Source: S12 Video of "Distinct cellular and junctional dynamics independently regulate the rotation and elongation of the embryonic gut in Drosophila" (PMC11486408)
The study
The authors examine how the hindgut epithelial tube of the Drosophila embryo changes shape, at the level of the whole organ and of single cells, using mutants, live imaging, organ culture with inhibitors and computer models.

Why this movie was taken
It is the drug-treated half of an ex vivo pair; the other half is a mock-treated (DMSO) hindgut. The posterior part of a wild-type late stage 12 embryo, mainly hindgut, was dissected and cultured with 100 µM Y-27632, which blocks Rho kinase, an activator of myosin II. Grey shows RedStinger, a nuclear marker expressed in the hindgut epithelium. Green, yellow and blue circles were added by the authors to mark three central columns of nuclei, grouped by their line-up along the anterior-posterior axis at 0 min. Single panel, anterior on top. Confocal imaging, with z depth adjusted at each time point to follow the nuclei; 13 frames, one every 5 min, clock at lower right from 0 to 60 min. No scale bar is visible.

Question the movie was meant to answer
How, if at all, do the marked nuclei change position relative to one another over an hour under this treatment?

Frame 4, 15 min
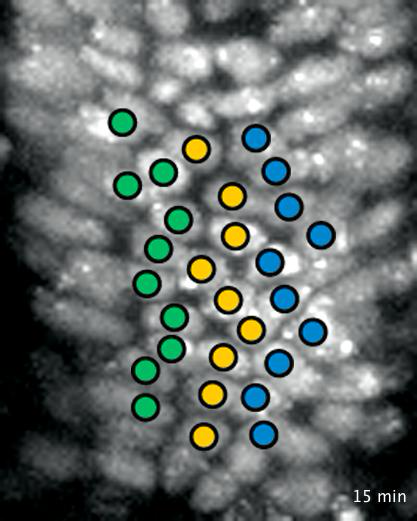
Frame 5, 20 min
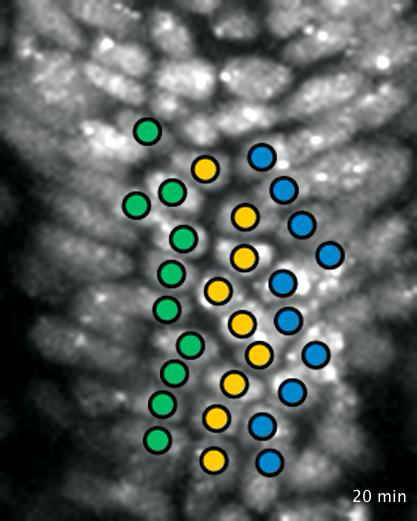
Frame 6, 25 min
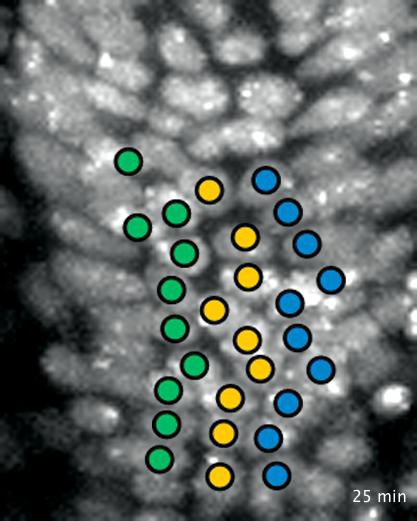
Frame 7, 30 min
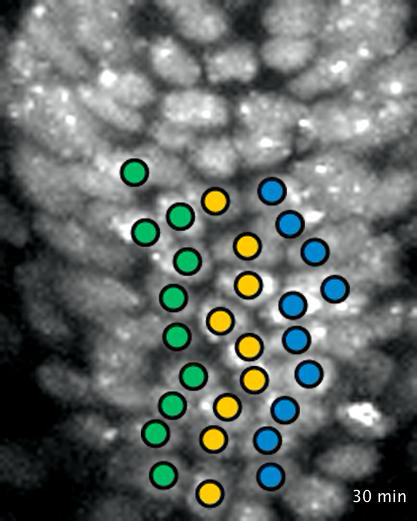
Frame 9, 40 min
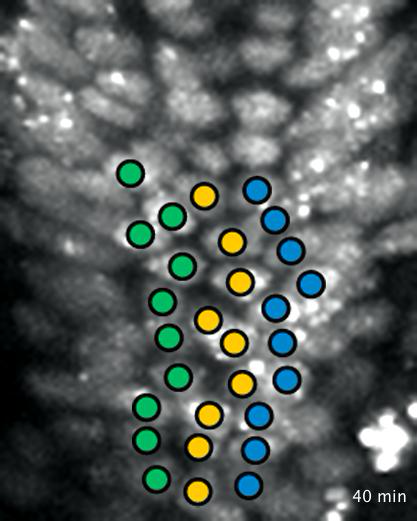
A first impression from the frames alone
A second row boundary drifts persistently the opposite way, against normal sliding. Seen: from about 15 min the cells posterior to this boundary move leftward relative to the cells just anterior to them in all three columns. In the outer columns the offset falls nearly steadily from most of a cell spacing to about zero by 50-60 min. In the central column it falls by about half a spacing with fluctuations. This is sustained and one-way, so the summary's 'locally and reversibly' does not cover it, and it lies only about three rows from the boundary that slips the normal way. Inference: without Rho kinase, rows may still slip but with inconsistent sign, so the whole-column lean cancels. That would be a loss of directional coordination and not of movement. Elastic straightening of a sideways bulge in mid-column is the main alternative.

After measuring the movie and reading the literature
One local sideways shift in a drug-stalled gut
In one fly gut whose twisting was stopped by a drug, nuclei at one of eight row boundaries really did drift the 'wrong' way for 45 minutes, but the next boundary drifted back, and guts that twist normally hide similar local shifts beneath their overall lean.

The two tests that would establish the reader's mechanism cannot be done here: there is one Y-27632 tracking movie, and membrane flow in its companion S10 was too poor to show interface slip. A third, whether twisting control guts have similar rows, came out partly against it.

A normal hindgut twists because each cell drifts left relative to the cell behind, so columns of nuclei come to lean. The paper says this stops when Rho kinase is blocked. The reader noticed one row boundary where nuclei drifted the other way.

That drift is there, at 1 of 8 boundaries. From 15 to 60 min the posterior-minus-anterior offset falls from 28 to 0 px (green), 28 to -3 (blue) and 23 to 9 (yellow), with cells about 37 px apart. Half a spacing remains after removing roll, narrowing and bow. S10 is the same explant, and optical flow of its nuclei, without the circles, gives the same sign in 3 of 3 columns, or 2 of 3 with heavier smoothing.

Its weight is modest. The next boundary back drifts the normal way by +0.60 spacing, so one or two rows move sideways and the column realigns. Part of the green change is row 6 moving inward, the patch narrows, and a protruding blue nucleus returns to line. Measured from 0 min the shift is smaller. Chance gives such a row with P about 0.03-0.05.

Nor is it shown to be special to the drug. In raw offsets, coherent wrong-way rows occur in S12 and the E-cad mutant, both without net twist, and in 0 of 18 rows of DMSO, wild-type and Par-3 guts, but that contrast is not significant (P 0.23-0.31). Once each gut's mean lean is removed, DMSO and wild type also show one, in one time window each, and pair scatter is similar (SD about 0.36-0.40 spacing vs 0.33-0.41). In its favour, the S12 row remains the largest from 15 min.

So what is seen is a zero mean with ordinary scatter: 26 of 52 half-hour pair changes are wrong-way, against 25% of 36 in DMSO. The paper plots this, pooled, in Fig 5F; Fig 5C shows this explant. Only the location and persistence of this one row are left as new.

The part of the interpretation that holds is that opposite shifts coexist and cancel. Active sliding that has lost its direction is untested: positions are 2D, manual and re-focused at each frame. I put local scatter and settling at about 72%, the novel reading at 8%.

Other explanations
1. The reader's reading: active sliding persists but with uncoordinated sign without Rho kinase. About 8%. For: pair shifts as large as in DMSO, zero bias; Fig 5F similar. Against: controls show similar local scatter once the lean is removed, so the drug need only remove the bias; E-cad is alike; nothing shows activity or interface slip. Test needed: several treated explants with membranes and z; not available.
2. Elastic straightening of a mid-column bulge as sole cause. About 10%. For: bow rises from 4-18 to 28-39 px by 15 min, and row 7 then falls back into line. Against: bow barely drops after 15 min (30 to 28, 28 to 25, 39 to 32 px); shift survives detrending.
3. Projection or placement artefact as sole cause. About 10%. For: depth re-chosen each frame and centres manual; outer columns change most; patch narrows. Against: near-monotonic trend; S10 nuclear flow, without the circles, correlates with circle displacement (r 0.78-0.85), though S10 comes from the same recording and cannot exclude depth effects. z data needed.

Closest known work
Nearest: PMC11486408 (source, opened by passages): same explant; reports zero mean displacement with broad two-sided spread. Left as new: only the position, three-column coherence and 45-min persistence of one wrong-way row in one explant.
PMC5997448 (opened by passages): defines sliding by the same 2D nuclear-pair measure, mean about -0.5 µm; coherent opposite sliding in Myo31DF mutants, where the whole organ inverts; no mixed-sign rows in the passages read.
PMC4682055 (opened by passages): in Drosophila genitalia Y-27632 impairs rotation, and myosin light chain knockdown lowers intercalation frequency and abolishes its left-right orientation. Closest precedent for loss of direction; differs in organ, in concerning junctions, and in frequency falling too.
PMC5891590, PMC5104503: search hits only, not opened.

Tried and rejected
Tracking error or identity swaps: rejected. Global roll, shear or narrowing as full explanation: rejected, -0.51 spacing remains. Whole-column bow relaxation alone: not favoured. Reversed shear of the whole posterior half: not found (dux/dy +0.02 from 15 min). My earlier statement that twisting guts lack such rows holds only for raw offsets; with the lean removed DMSO and WT have them, so drug-specificity is dropped. My earlier statement that S10 could not be matched to S12 is replaced: it is the same explant. Membrane test in S10: run, uninformative.

